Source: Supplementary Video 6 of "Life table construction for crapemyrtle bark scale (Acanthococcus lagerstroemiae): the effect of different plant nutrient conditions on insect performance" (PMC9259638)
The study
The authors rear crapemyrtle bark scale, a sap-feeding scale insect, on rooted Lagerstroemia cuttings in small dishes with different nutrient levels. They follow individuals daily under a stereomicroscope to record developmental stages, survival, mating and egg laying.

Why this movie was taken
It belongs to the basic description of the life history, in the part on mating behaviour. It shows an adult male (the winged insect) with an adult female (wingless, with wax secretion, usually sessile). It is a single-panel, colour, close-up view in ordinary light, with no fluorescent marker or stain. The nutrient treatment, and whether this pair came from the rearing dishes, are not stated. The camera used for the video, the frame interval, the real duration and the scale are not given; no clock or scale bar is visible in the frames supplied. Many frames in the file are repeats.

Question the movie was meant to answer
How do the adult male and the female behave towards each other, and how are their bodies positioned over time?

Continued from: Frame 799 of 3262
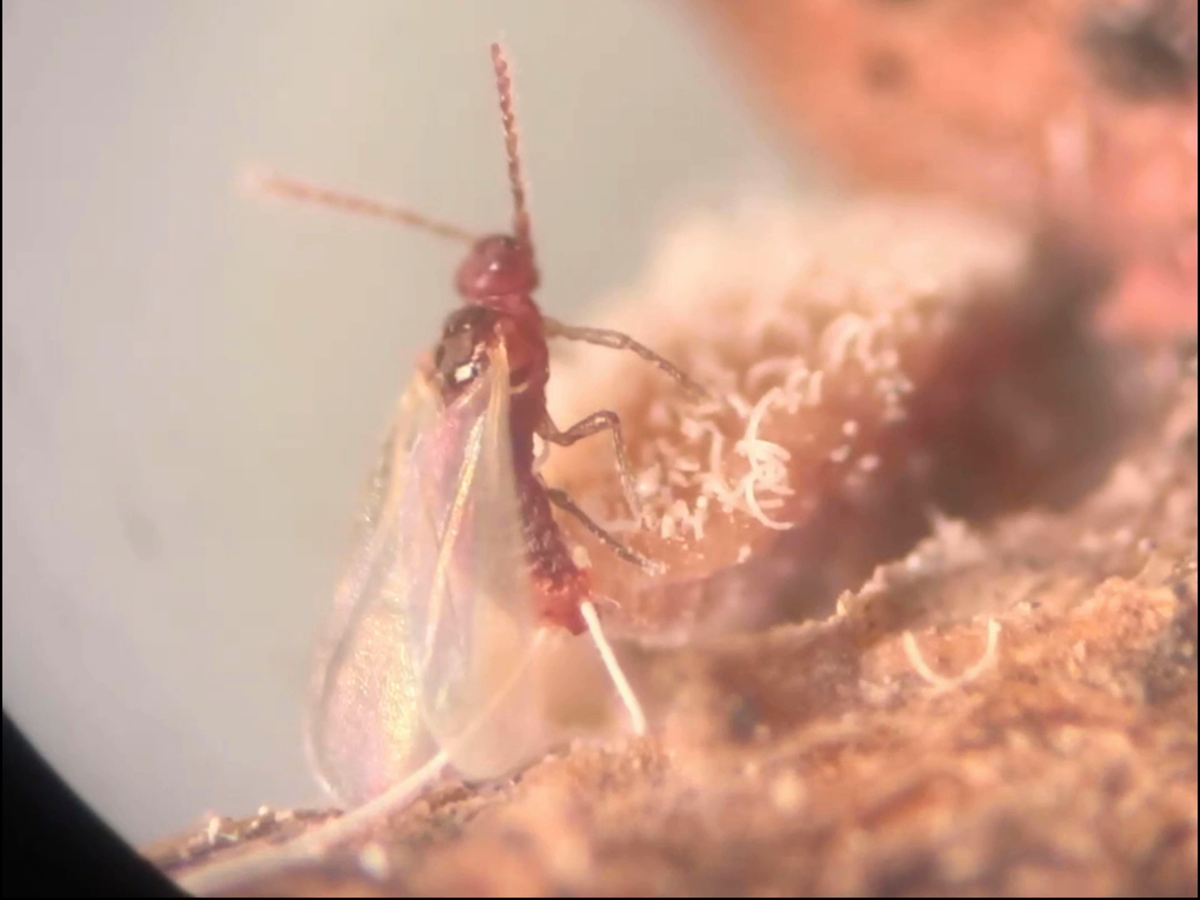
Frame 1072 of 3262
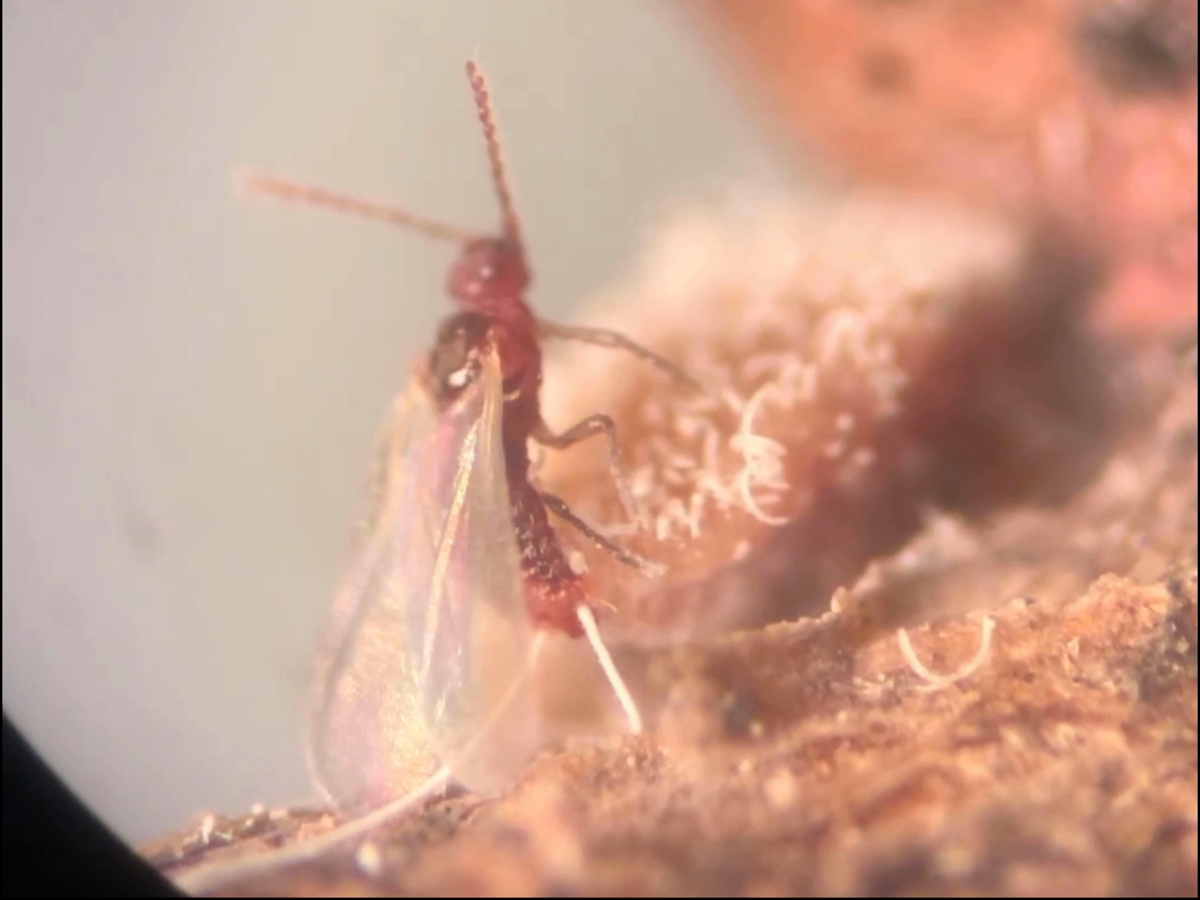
The pair remains in the long hold, with the male settling slightly further rather than changing position. Measured against the bark and the female's wax, his head, thorax and abdominal tip sink by a small amount, mostly in the first half of the interval, and then stay there. His feet keep roughly their places on her, so he probably lets his braced legs yield a little, lowering his genital end along her margin without releasing his grip. The shift is slow, small and one-way, which again argues against visible rhythmic thrusting. It could equally be postural sag, and insertion remains hidden.

His upright antenna leans gradually back, away from her, while the other keeps its angle. This is probably a slight turn at the head or antennal base, and he still does not tap her.

The female makes no visible movement, and her wax curls and exposed side are unchanged, so any continuing adjustment is still his.

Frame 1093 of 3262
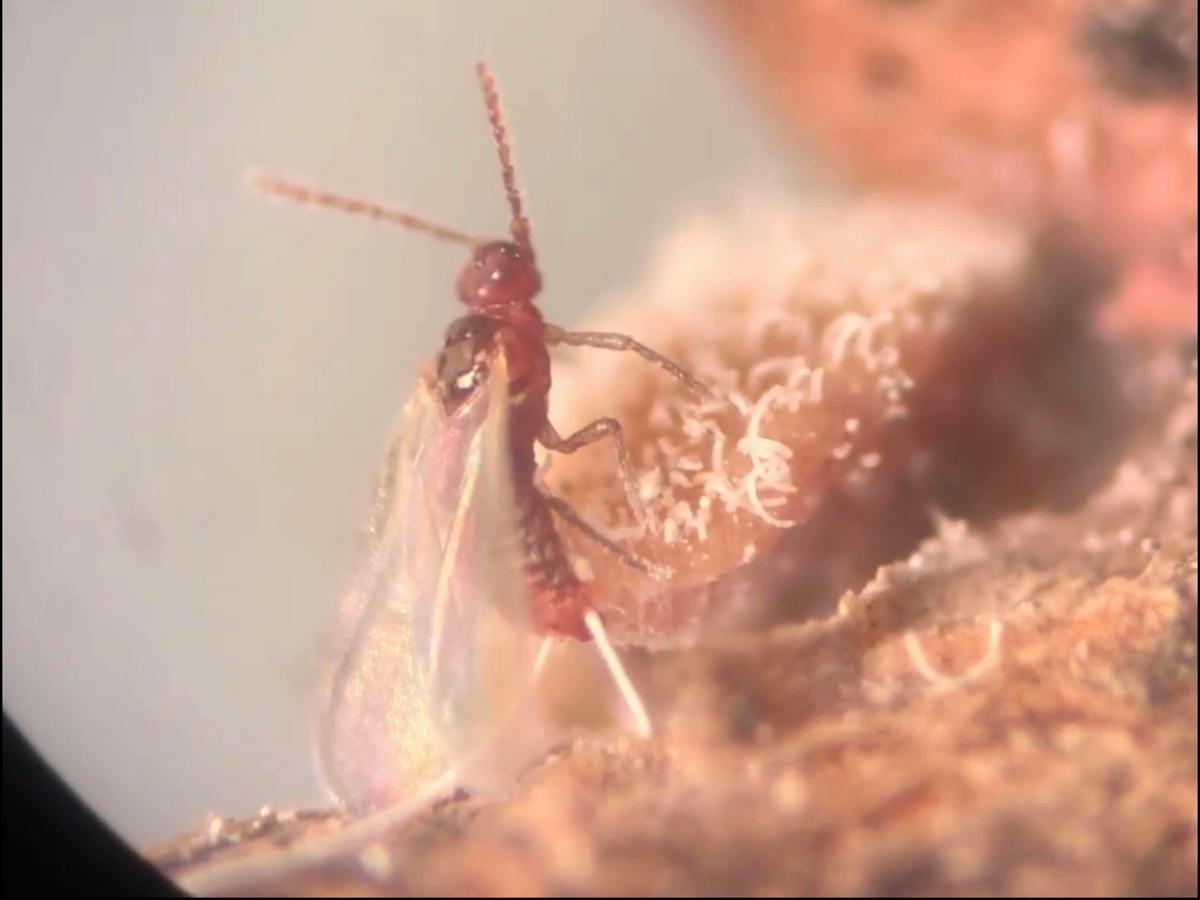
The pair does not visibly change its behaviour: the male keeps his upright brace, bent legs and spread antennae, and his abdominal tip stays low beside the female's margin. The small displacement is shared by both insects and the bark as the focus moves nearer and then deeper, so the slow settling I described earlier does not visibly continue here.

The deeper focus does add evidence about contact. The male's legs and the female's curled wax sharpen together, so his feet probably rest on or among her filaments rather than just overlapping them in the view. The wax may give his claws some purchase, though that is a guess. His tip is also fairly sharp alongside her lower margin, which fits close apposition but does not show insertion.

Her flank carries separate curls and short stubs, as expected if individual cuticular glands each extrude their own filament. She still makes no visible response.

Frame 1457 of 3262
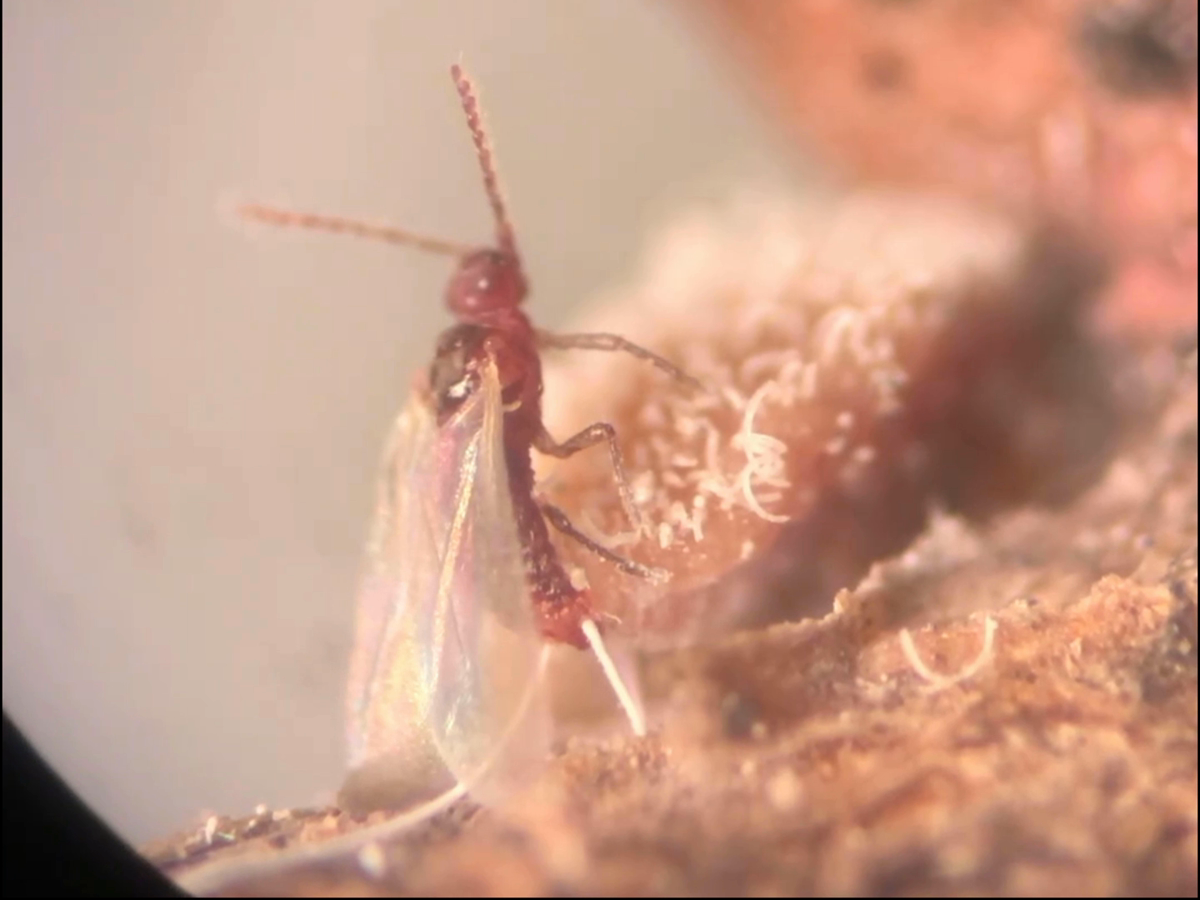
The male leans back a little more while keeping hold of the female, so the settling that had paused at the last note resumes as a slow tilt. Relative to the bark and her wax, his head moves back and sinks slightly, both antennae rotate backward together, and his abdominal tip sits a touch lower at her margin. Because the antennae turn with the body, at least some of the upright antenna's backward swing is probably whole-body lean, rather than the antennal movement I suggested earlier. His legs keep their bends, as expected if he is hanging against his braced feet.

His trailing wings also gather gradually into a narrower sheet, their outer margin moving inward and exposing bark near the tips. This could be slight folding at the hinges or passive sliding as he tilts; there is no fanning.

Sharper focus shows a thin strand and a small pale projection between his tip and her. These may be setae or wax, and I would not identify either as his penial sheath. She makes no visible response.

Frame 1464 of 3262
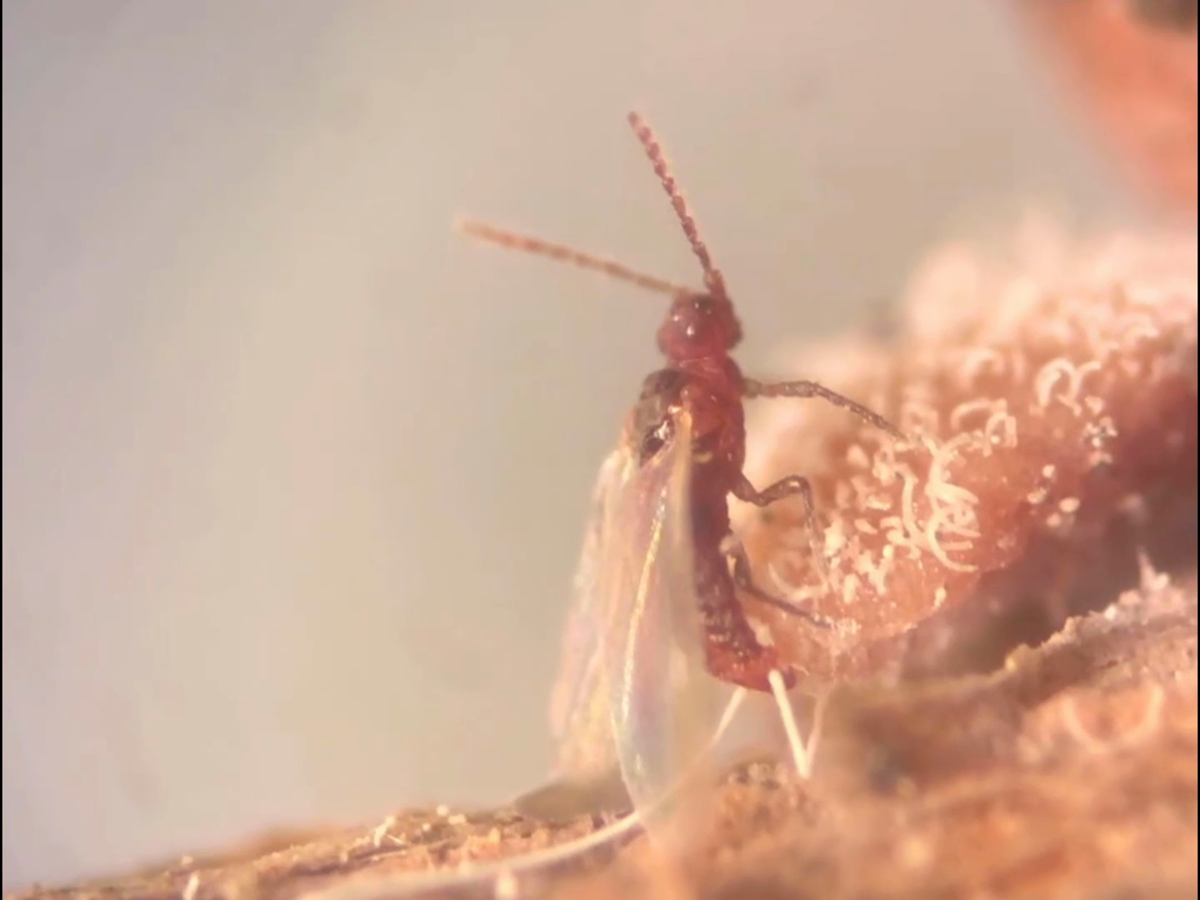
The male stays braced against the female without a clear change in mating behaviour. The abrupt displacement carries the insects and bark together and alters their perspective, so it reflects a new view rather than the pair moving. His front leg still reaches her wax, his middle leg stays sharply bent and his hind leg still reaches her lower margin. His slightly straighter body, closer antennae and narrower wings cannot safely be called movements across this change.

The more side-on view helps with genital posture: his terminal abdominal segments turn toward the female like a short foot, at the level of her margin. That would direct his genitalia toward her underside while his legs hold his thorax away, although insertion stays hidden. A thin strand beside his near tail filament runs down toward the bark rather than into her, so it is probably wax, not a penial sheath.

Her curls keep the same arrangement, with no visible response.

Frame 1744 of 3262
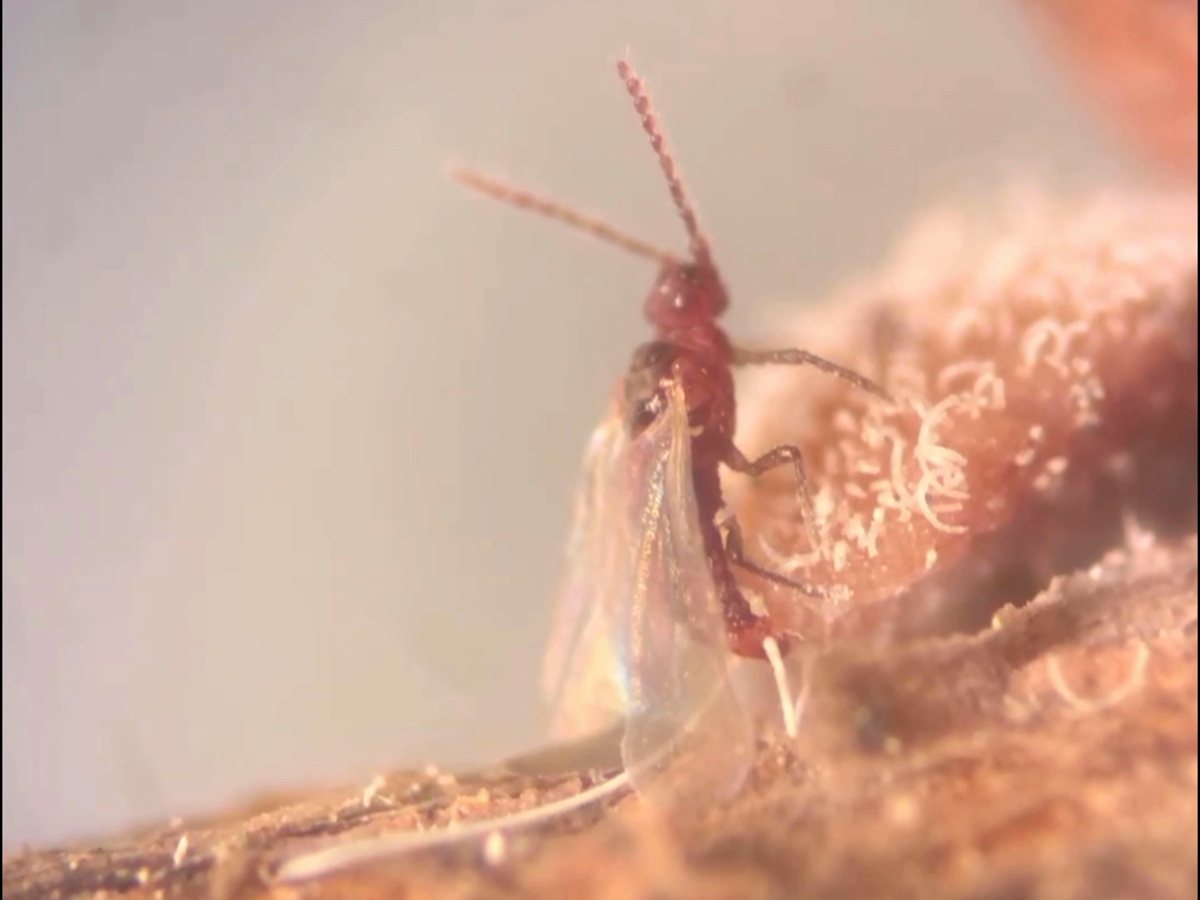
The male keeps his hold on the female while gradually changing how he carries his wings, so he is still making small adjustments within a stable mating posture. His near forewing slides across his lower abdomen toward her and opens into a broader sheet, largely undoing the narrowing I described earlier. The antenna held upright also comes to look longer, probably because it tilts more fully into view. Both changes would follow if he rolls slightly about his long axis, though small, separate movements at the wing hinge and antennal base could do the same. He does not fan.

Compared with her wax, his feet and abdominal tip stay almost in place, while the upward drift is shared with the bark. His abdomen looks slimmer and his far tail filament loses its upper part mainly because the wing now covers them; this is not abdominal contraction.

The maintained apposition still fits prolonged coupling, but insertion and sperm transfer remain hidden. The female makes no visible response.

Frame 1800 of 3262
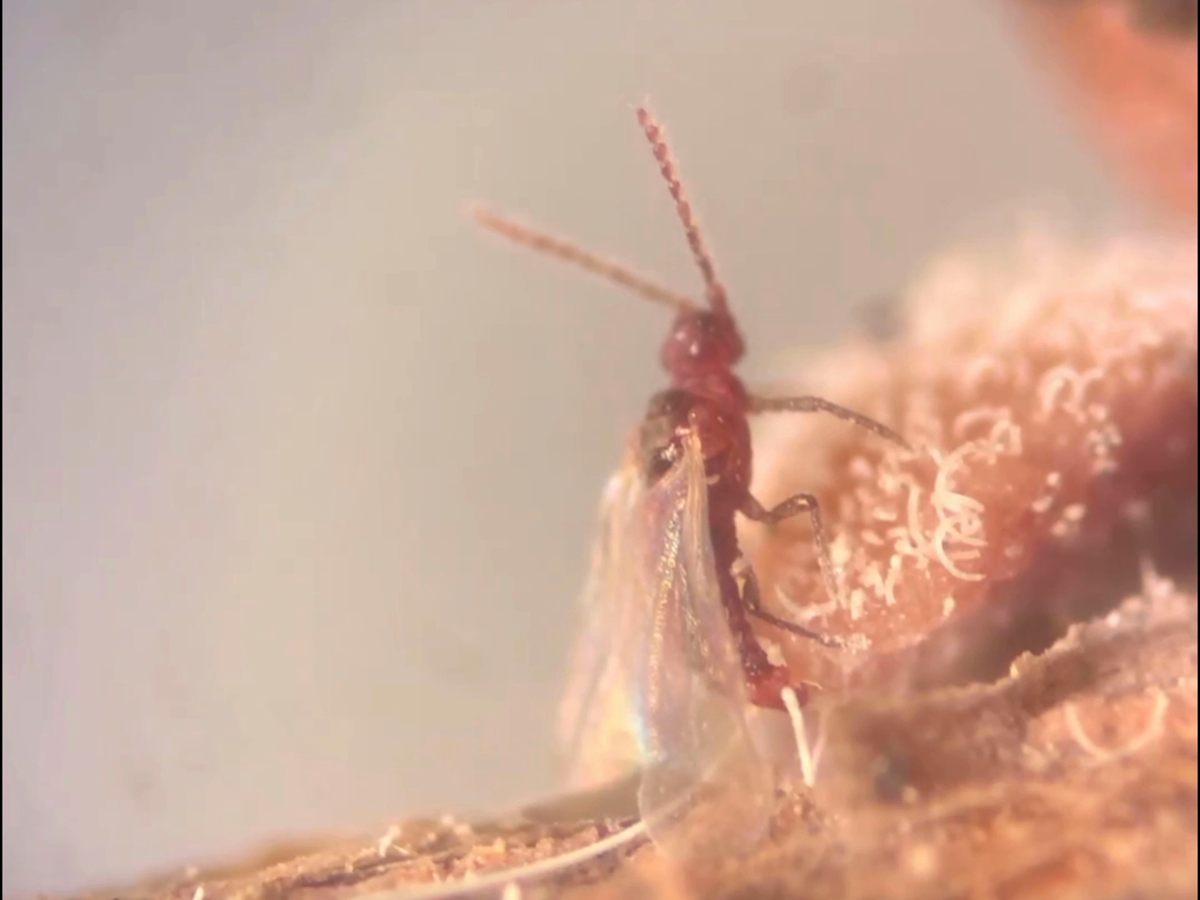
The male simply holds his mating posture through this stretch, and neither insect visibly changes its behaviour. His head, feet and abdominal tip move together with the female's wax and the bark, so that displacement belongs to the view. His leg bends, his spread antennae and the place of his tip beside her margin are all preserved.

His near forewing also stays broad over his lower abdomen. The earlier opening was therefore a lasting change in how he carries the wing rather than the start of fanning, and any body roll behind it has not visibly continued.

His hind foot stays at a small clump of her wax near the lower margin, so he is probably still bracing there, though active grip cannot be told from simple resting contact. Such stillness fits prolonged coupling, but also a motionless wait beside her, because insertion and sperm transfer remain hidden. She makes no visible response, and no wax is seen being displaced.

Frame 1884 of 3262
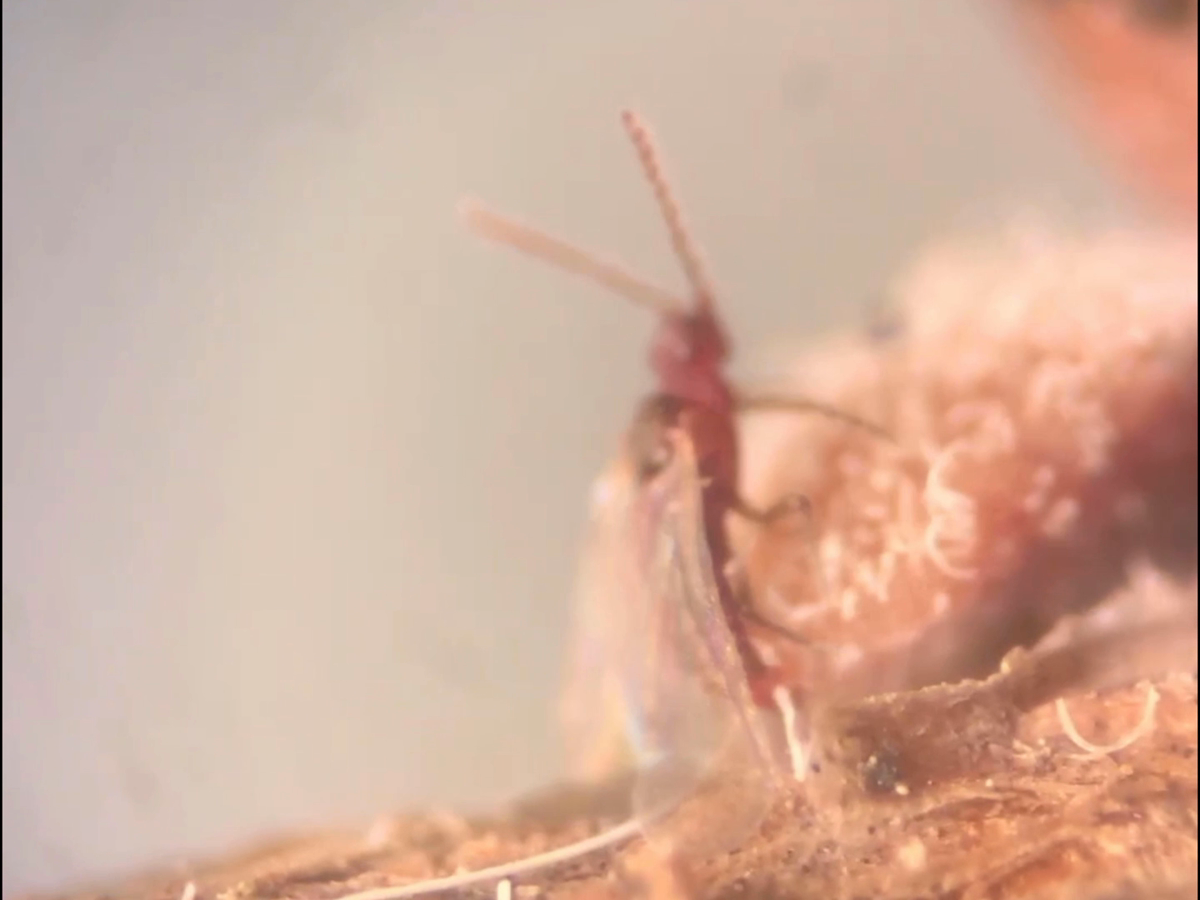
The pair keeps the same hold, and neither insect visibly changes its behaviour. The male's front leg stays extended onto the female's wax, his middle leg stays sharply bent, his hind foot stays at the same wax clump and his abdominal tip stays beside her lower margin. The late softening of both insects is a refocus toward the nearer bark, and their slight shift is shared with that bark, so it is not a new lean or a release.

The nearer focus brings out the bark ridge in front of the female's underside. This ridge probably hides part of the space where genital contact would occur, so the lack of a visible penial sheath says little about whether he is coupled. A curved strand lying on this bark resembles her curls and may be shed wax, though its source is unknown.

His unbroken stillness fits prolonged coupling with no visible thrusting, or quiet waiting. She again shows no visible response.

